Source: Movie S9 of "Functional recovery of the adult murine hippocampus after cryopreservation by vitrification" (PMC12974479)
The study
The authors load adult mouse (C57BL/6J) brain slices, 350 µm thick and cut horizontally, with a cryoprotectant mixture called V3, cool them to cryogenic temperature, rewarm them, wash the V3 out and test the tissue. The aim is for the water to solidify as a glass (vitrification) instead of forming ice.

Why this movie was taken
It belongs to a series in which the final V3 concentration and the rewarming speed are varied. This slice was loaded with 57% w/v V3, cooled, and rapidly rewarmed by covering it with 52% w/v V3 solution at -10 °C. Single stereomicroscope view, lit from behind, with no fluorescent marker. In this assay a glassy, transparent look is read as vitreous tissue and a dull, opaque look as ice. The slice lies on a polyester mesh (mesh size 74 µm). No clock or scale bar is visible in the frames supplied; frame interval not stated.

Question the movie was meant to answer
At this V3 concentration, is there visible ice in the slice, and how does the slice's appearance change, if at all, during rapid rewarming?

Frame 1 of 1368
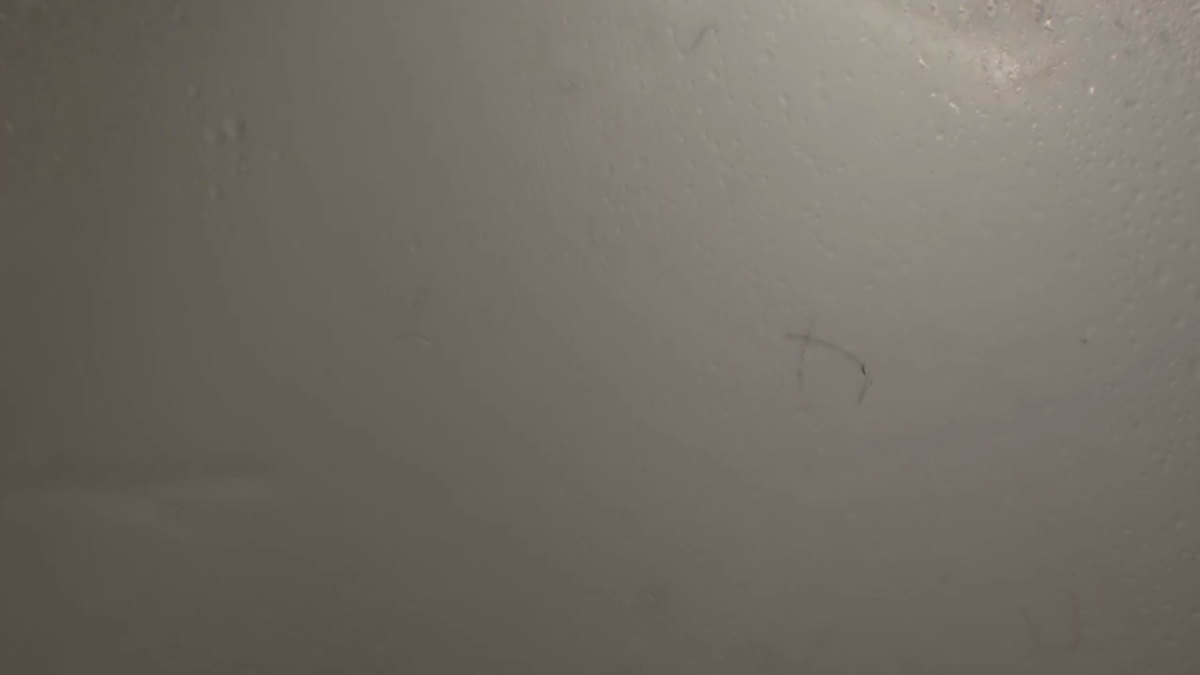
The system is a 350 µm horizontal slice of adult mouse brain, in which neurons, glia, myelinated axons and capillaries are packed around a narrow extracellular space. Most of its mass is water, held inside cells and between them. Ice growing in that water would concentrate the remaining solutes, draw water out of cells and tear membranes and synapses. Loading with 57% V3 replaces part of the water and hampers the ordering of the rest, so on cooling the tissue can become so viscous that it sets as a glass.

Rewarming is a second hazard. In other vitrified systems, molecules regain mobility above the glass transition while still below the melting point, so tiny nuclei can grow into ice; fast warming shortens that window. Covering the slice with 52% V3 at -10 °C tests this. Ice crystals would scatter the backlight and turn tissue dull, though myelinated tracts also scatter light, so regional darkness alone is not proof of ice.

No slice or mesh is recognisable yet: the field is nearly featureless, with only small droplet-like or frost-like specks and a fibre, probably on a surface in the light path. The tissue's state, glassy or icy, therefore cannot be judged from this frame.

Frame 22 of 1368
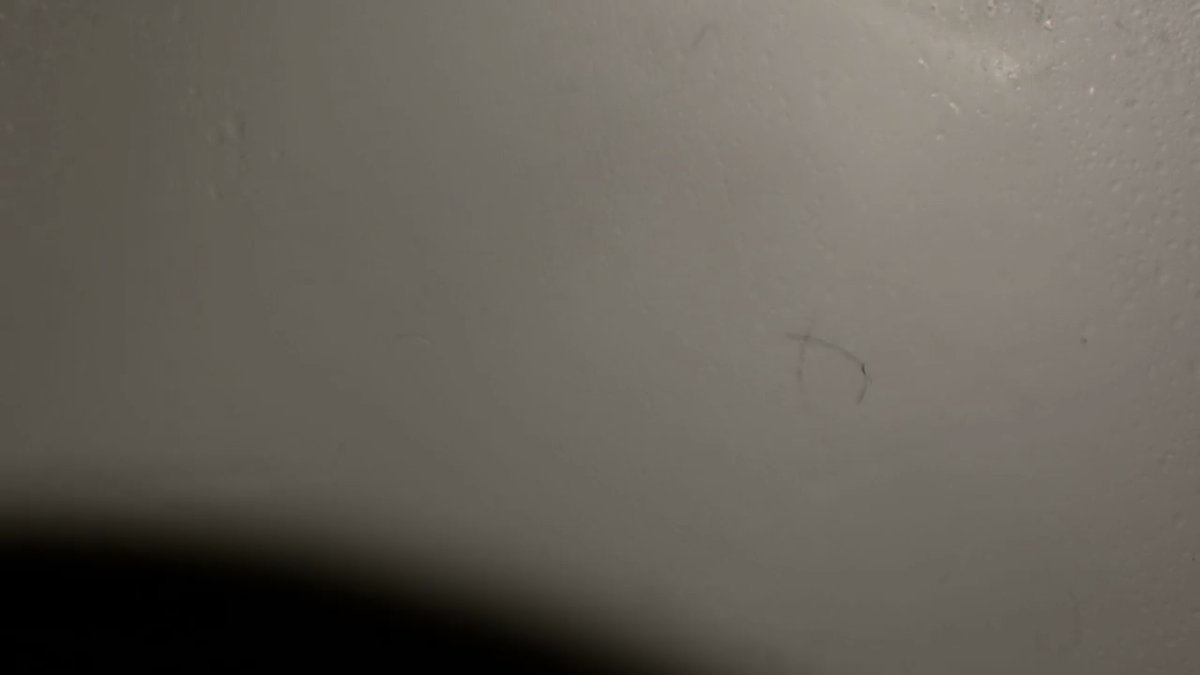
The brain slice is still not identifiable, so nothing yet shows whether its water is glass or ice. The field stays unchanged until just before the current frame, when an opaque object with a smooth, badly defocused edge abruptly enters. It is probably a holder or instrument above the focal plane, perhaps bringing the cold slice into view. Its darkness should not be read as frozen tissue, because it blocks the backlight completely and shows no brain outline, fibre tracts or mesh.

If this is the transfer, it matters for the tissue: a slice only 350 µm thick has little thermal mass and can begin warming in air, more slowly than under liquid. Should it pass its glass transition there, water in cells and extracellular space could regain enough mobility to crystallise before the 52% V3 arrives. The slice's first clear appearance will therefore be the baseline for any change during rewarming.

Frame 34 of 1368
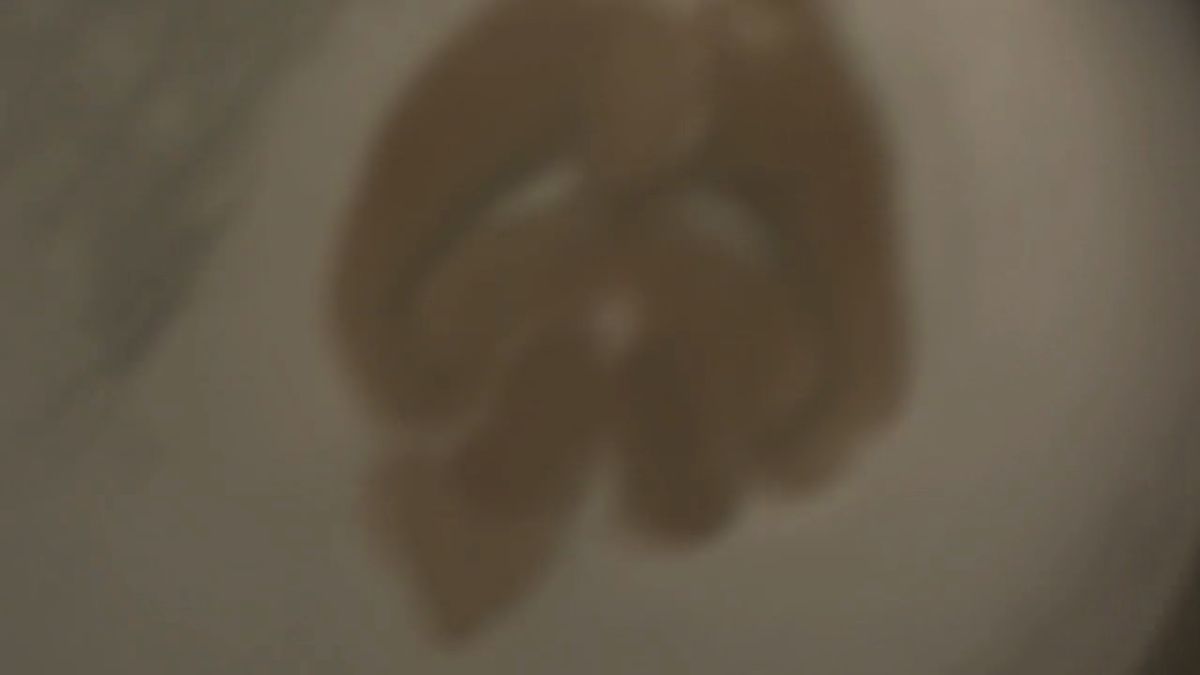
The slice has now arrived, and its tissue passes the backlight fairly evenly, which fits a largely glassy state. The cortex and deeper regions look translucent, with no chalky patch or spreading opaque front. The opaque object was the rim of a round holder, as suspected, and the slice moves in with it.

The brain's layout is recognisable: two hemispheres taper toward what are probably the frontal poles, curved clear gaps flank the midline, probably the lateral ventricles, and the darker lobes behind are probably midbrain or hindbrain. The darker regions follow this anatomy on both sides, so they more likely reflect tissue density and myelin than ice.

The tissue lightens as it settles, but the background brightens too, so this is probably illumination or exposure rather than ice melting. Poor focus could hide fine crystals. The dull patch beside the slice lies outside the tissue and could be frost or solution on the support. The 52% V3 is not seen arriving, so this is a provisional pre-rewarming baseline.

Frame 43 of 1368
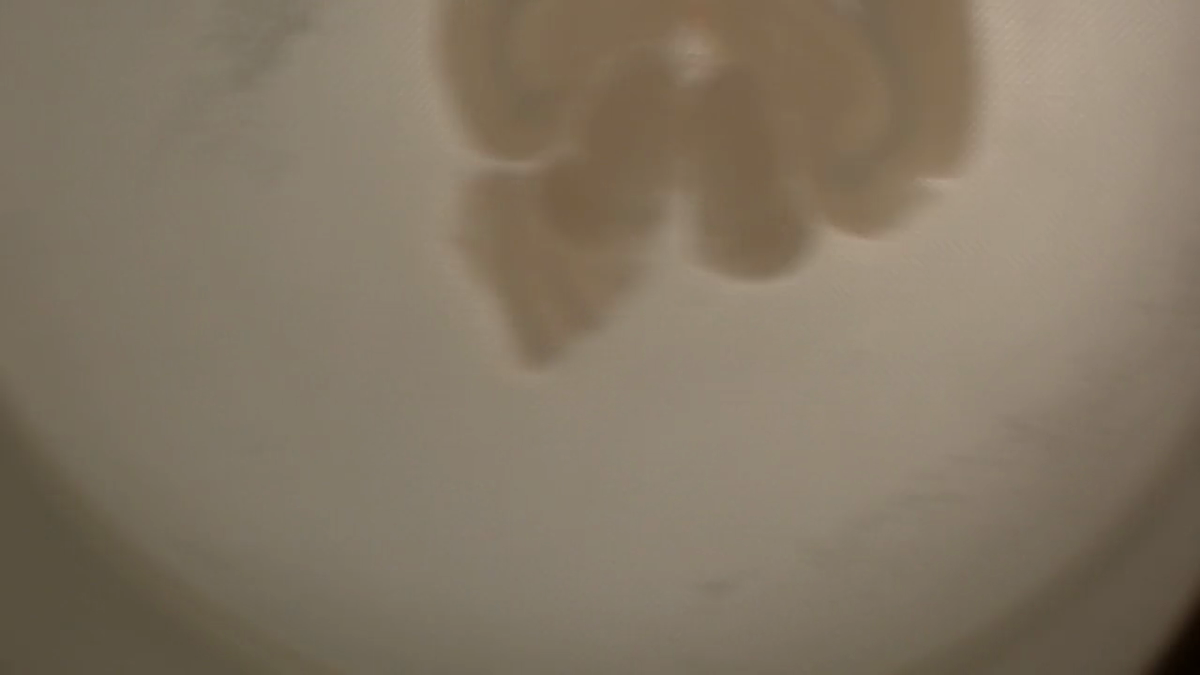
The slice still looks glassy now that its internal anatomy is sharper, with no sign that its water is crystallising. Curved hippocampal formations lie beside the ventricular gaps, each bordered by a darker band that is probably white matter. The fan-shaped piece behind carries dark stripes, probably the branching white matter of cerebellar folia, and the rounded lobes beside the midline are probably colliculi. That these tissue boundaries stay readable argues against dense, light-scattering ice, though not against microscopic crystals.

The slice slides with its holder and its front leaves view, so the lost regions are not a tissue change. Brain and background brighten together, again pointing to exposure; the tissue also contrasts less with its surroundings, which could be stray light and need not mean clearing. A reddish spot near the central gap is probably residual blood. No 52% V3 is seen covering the slice, so this still looks like the pre-rewarming baseline.

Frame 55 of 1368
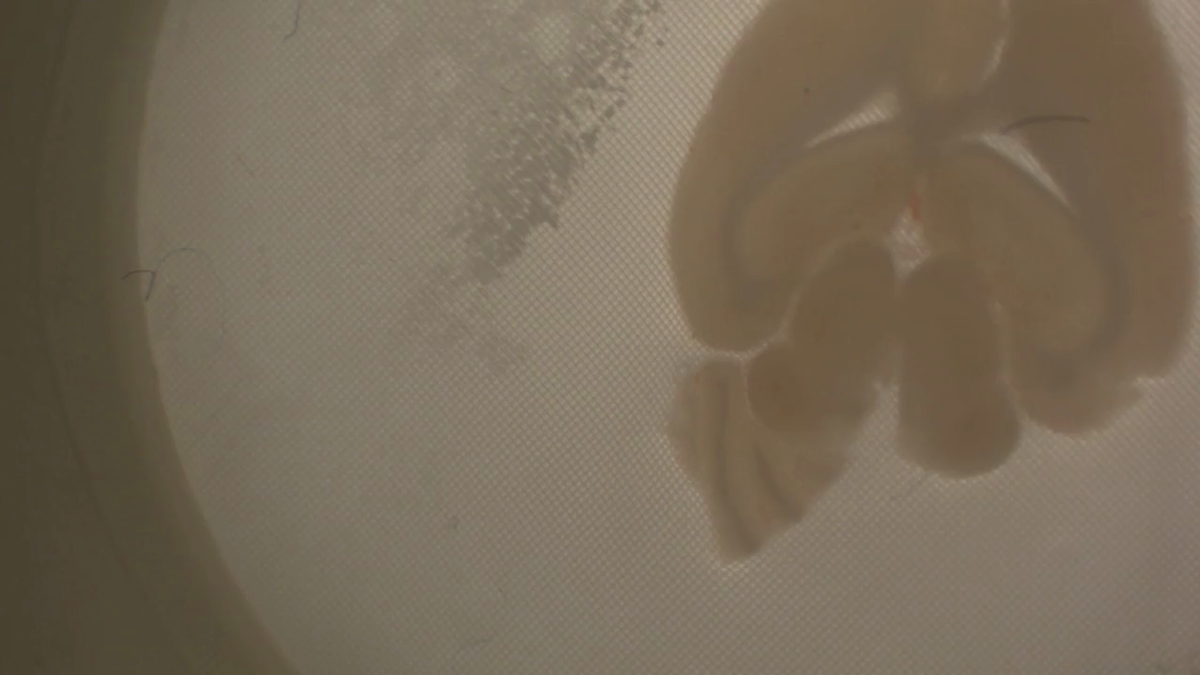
The slice comes into focus and still appears to be held mainly as glass, without an opaque patch or spreading front, but its texture is not quite uniform. Cortex and the rounded midbrain lobes look even, and the cerebellar stripes are now sharp, supporting the earlier reading of white matter. The grey bands along the hippocampus also follow fibre tracts, where myelin would scatter light without any ice.

The mesh shows as a grid through the lateral ventricles, so no opaque ice fills them. In the open gap behind the midline it is broken into irregular bright points, and a faint fine mottle may be present in the hippocampi beside it, though image grain makes this hard to judge here. Sparse small crystals in tissue and residual V3 could do this; so could fine frost or a rough, uncovered surface. Elsewhere the tissue hides the mesh, probably because its lipids and proteins scatter light. The coarse granular patches on the mesh, probably frost or crystallised residual solution, are not matched in the brain.

The front of the slice returns because the holder moves, and the whole view darkens together. No liquid is seen covering the slice, so this sharper view is a better pre-rewarming baseline.

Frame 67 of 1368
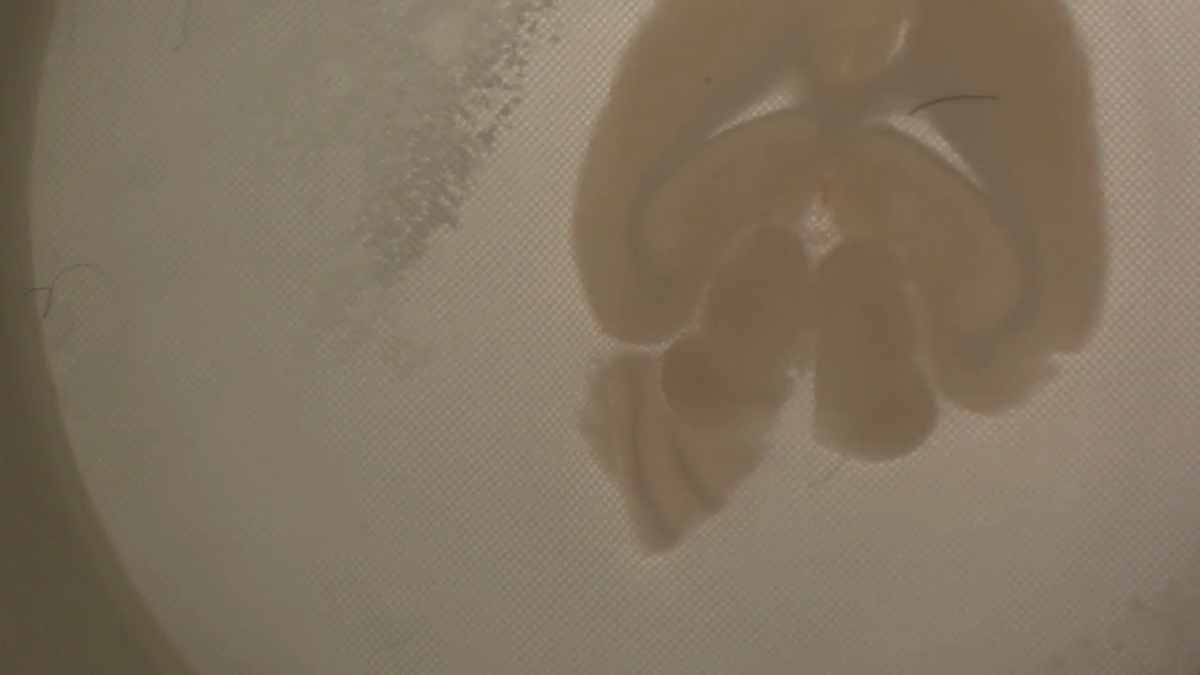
The slice shows no visible phase change over this interval: its water still appears to be mostly glassy, and no dull spot or front appears in cortex, hippocampus or midbrain lobes. The holder shifts sideways and brings both lateral edges of the brain into view. These outer margins, which would probably warm early, are as evenly translucent as the interior, and the darker bands still follow the same probable white-matter tracts.

The stability has two possible explanations. The tissue may still be below its glass transition, where molecules barely diffuse and nuclei cannot grow. Or it may already be softening, with 57% V3 keeping crystal growth too slow to see; without a temperature reading the frames cannot separate these. The granular deposit moves with the mesh and persists without obvious melting, so if it is frost, the support is probably still cold. No 52% V3 is seen arriving, so this remains the pre-rewarming baseline.

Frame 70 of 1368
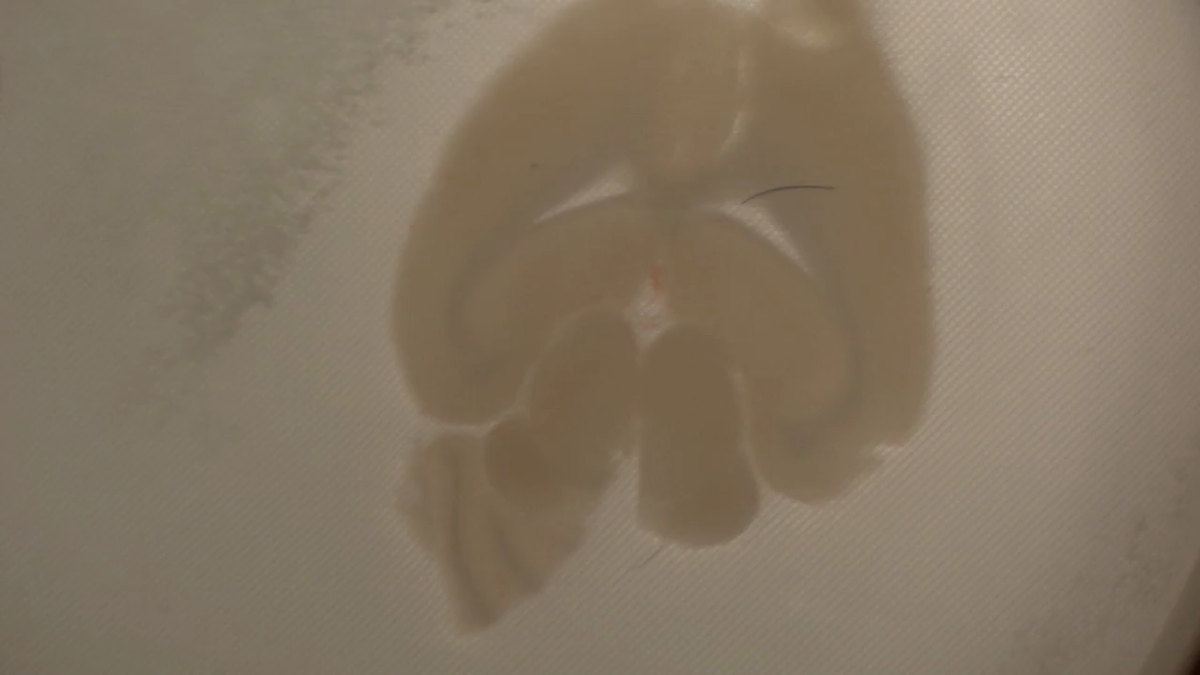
The brain slice shows no visible change in physical state over these three frames, so its water still appears to be mostly glassy. The holder shifts and carries cortex, hippocampus, midbrain lobes and the cerebellar piece together, without any change in their relative positions. The tissue looks slightly paler and its probable white-matter bands fainter, but the mesh and granular deposit soften too, so blur from movement or focus explains this better than clearing of the tissue.

More of the front of the brain is now in view, including a pale patch near its edge. Because it looks light against the backlight, it is probably thin tissue, a small gap or surface glare, but a chalky patch of ice cannot be excluded until it is seen in focus. No dull front spreads from it, and the 52% V3 is still not seen arriving.

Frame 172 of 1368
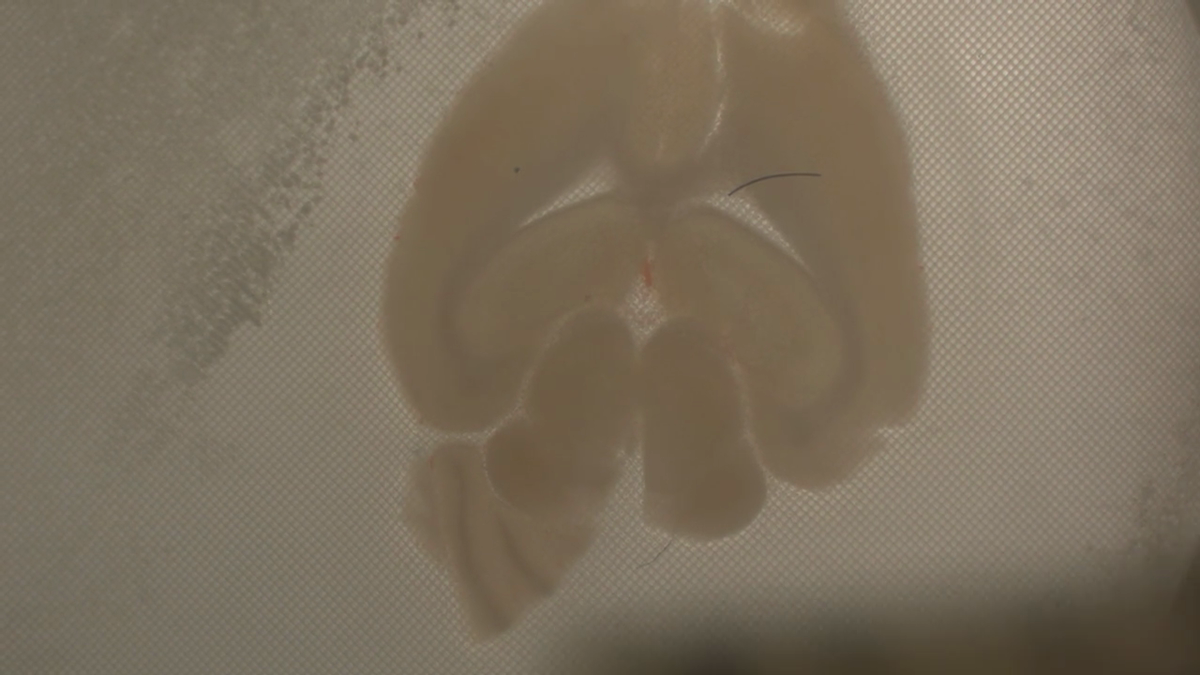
The slice holds its physical state over this longer interval and appears mostly glassy, but a fine fixed mottle now shows in both hippocampi and in the pale medial tissue at the front. It keeps almost the same pattern through the interval. Mesh seen through the midline gap stays broken into irregular points, while the lateral ventricles show a more regular grid. Sparse ice formed during cooling is the likeliest reading: at 56% V3 in this series, coarser dark grains fill much of the tissue, whereas at 58% the mesh can be seen as a regular grid through the tissue. Fine frost or surface roughness could contribute, so this is suggestive rather than proof.

There is no dense patch or spreading front. The mottle becomes somewhat stronger in the frontal tissue, which could be slow crystal growth or settling frost. The probable white-matter bands look distinct again now that focus has recovered, and the pale patch at the front does not expand.

Outside the tissue, new grains gather on the mesh toward the holder rim. If this is frost from moist air, the support is still cold, so the slice has probably not warmed much.

A defocused dark object now enters behind the brain, probably the tool that will deliver the 52% V3. No liquid is visible, so this is likely the last pre-rewarming baseline.

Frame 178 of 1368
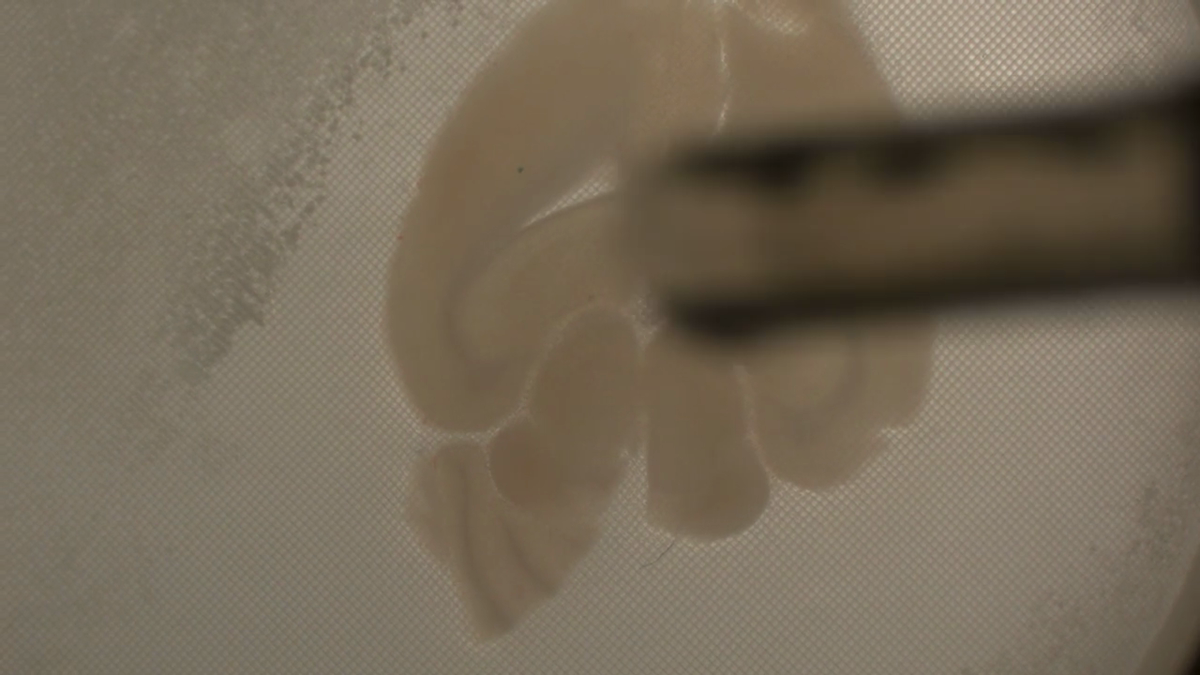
The brain slice still shows no visible freezing or melting in the tissue that stays exposed, so its water probably remains mostly glass. The tube-like tool swings over the slice, then draws back partway, uncovering the middle of one hippocampus. That hippocampus, its white-matter band and the neighbouring cortex look as translucent as before, while the opposite hippocampus and lateral ventricle remain partly hidden and cannot be judged.

The shape fits a pipette positioned to deliver the 52% V3, but a tool sent to move the fibre lying over the hidden ventricle is also possible. No advancing liquid edge is clear, and the granular deposit persists, so bulk rewarming has probably not begun.

One colliculus-like lobe now shows a darker rounded tip where it meets the cerebellar piece. The change is confined to this junction and not chalky, so shading or slight tissue overlap is likelier than ice. It should be checked once the tool withdraws.

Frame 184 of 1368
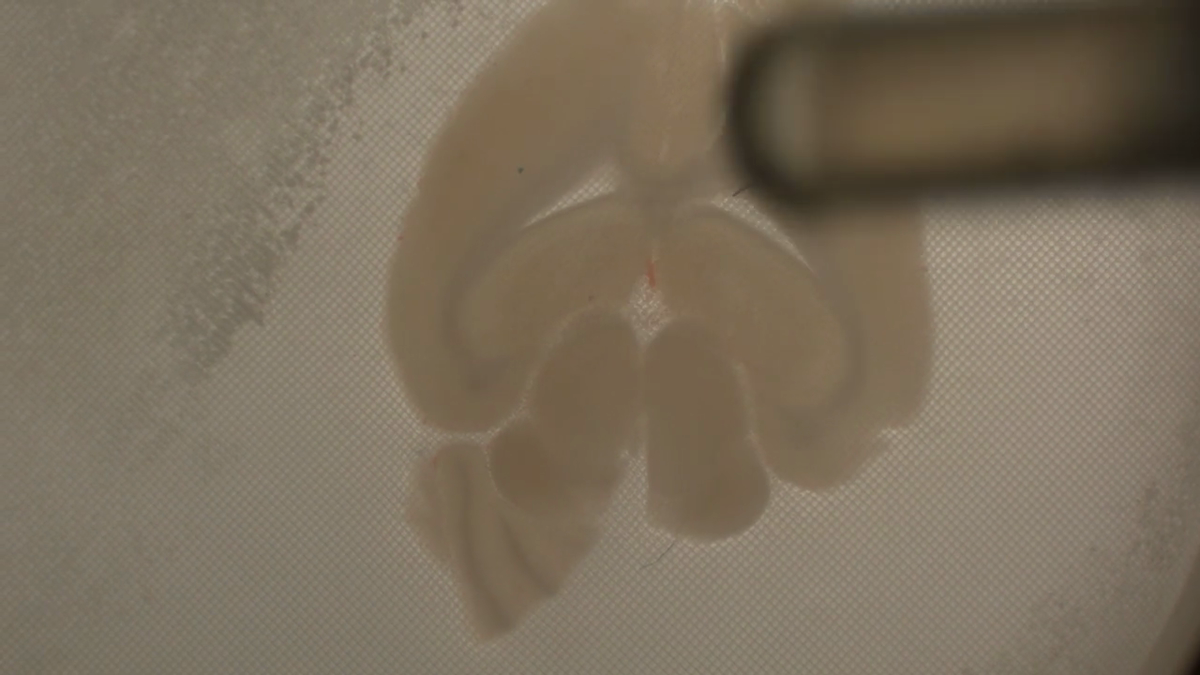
The brain slice shows no visible ice growth, and both sides can now be compared. The tool withdraws toward the front of one hemisphere, uncovering the hidden hippocampus and lateral ventricle. That hippocampus matches its partner in translucency, with the same curved white-matter band and the same faint fine mottle, so the water there probably remains mostly glass with, at most, sparse crystals. The mesh in the midline gap is still broken into points. The reddish midline spot, probably residual blood, is unchanged.

The darker lobe tip beside the cerebellar piece persists without spreading, and the opposite lobe ends in a similar rounded form. This symmetry favours anatomy, probably the inferior colliculi, over the shading, overlap or ice I considered earlier.

The fibre remains by the ventricle, so the tool has not removed it. The tool's dark internal clumps give way to an even interior with a rounded end, perhaps liquid V3 reaching its tip. No liquid edge crosses the tissue and the granular deposit persists, so rewarming by immersion has apparently not begun.

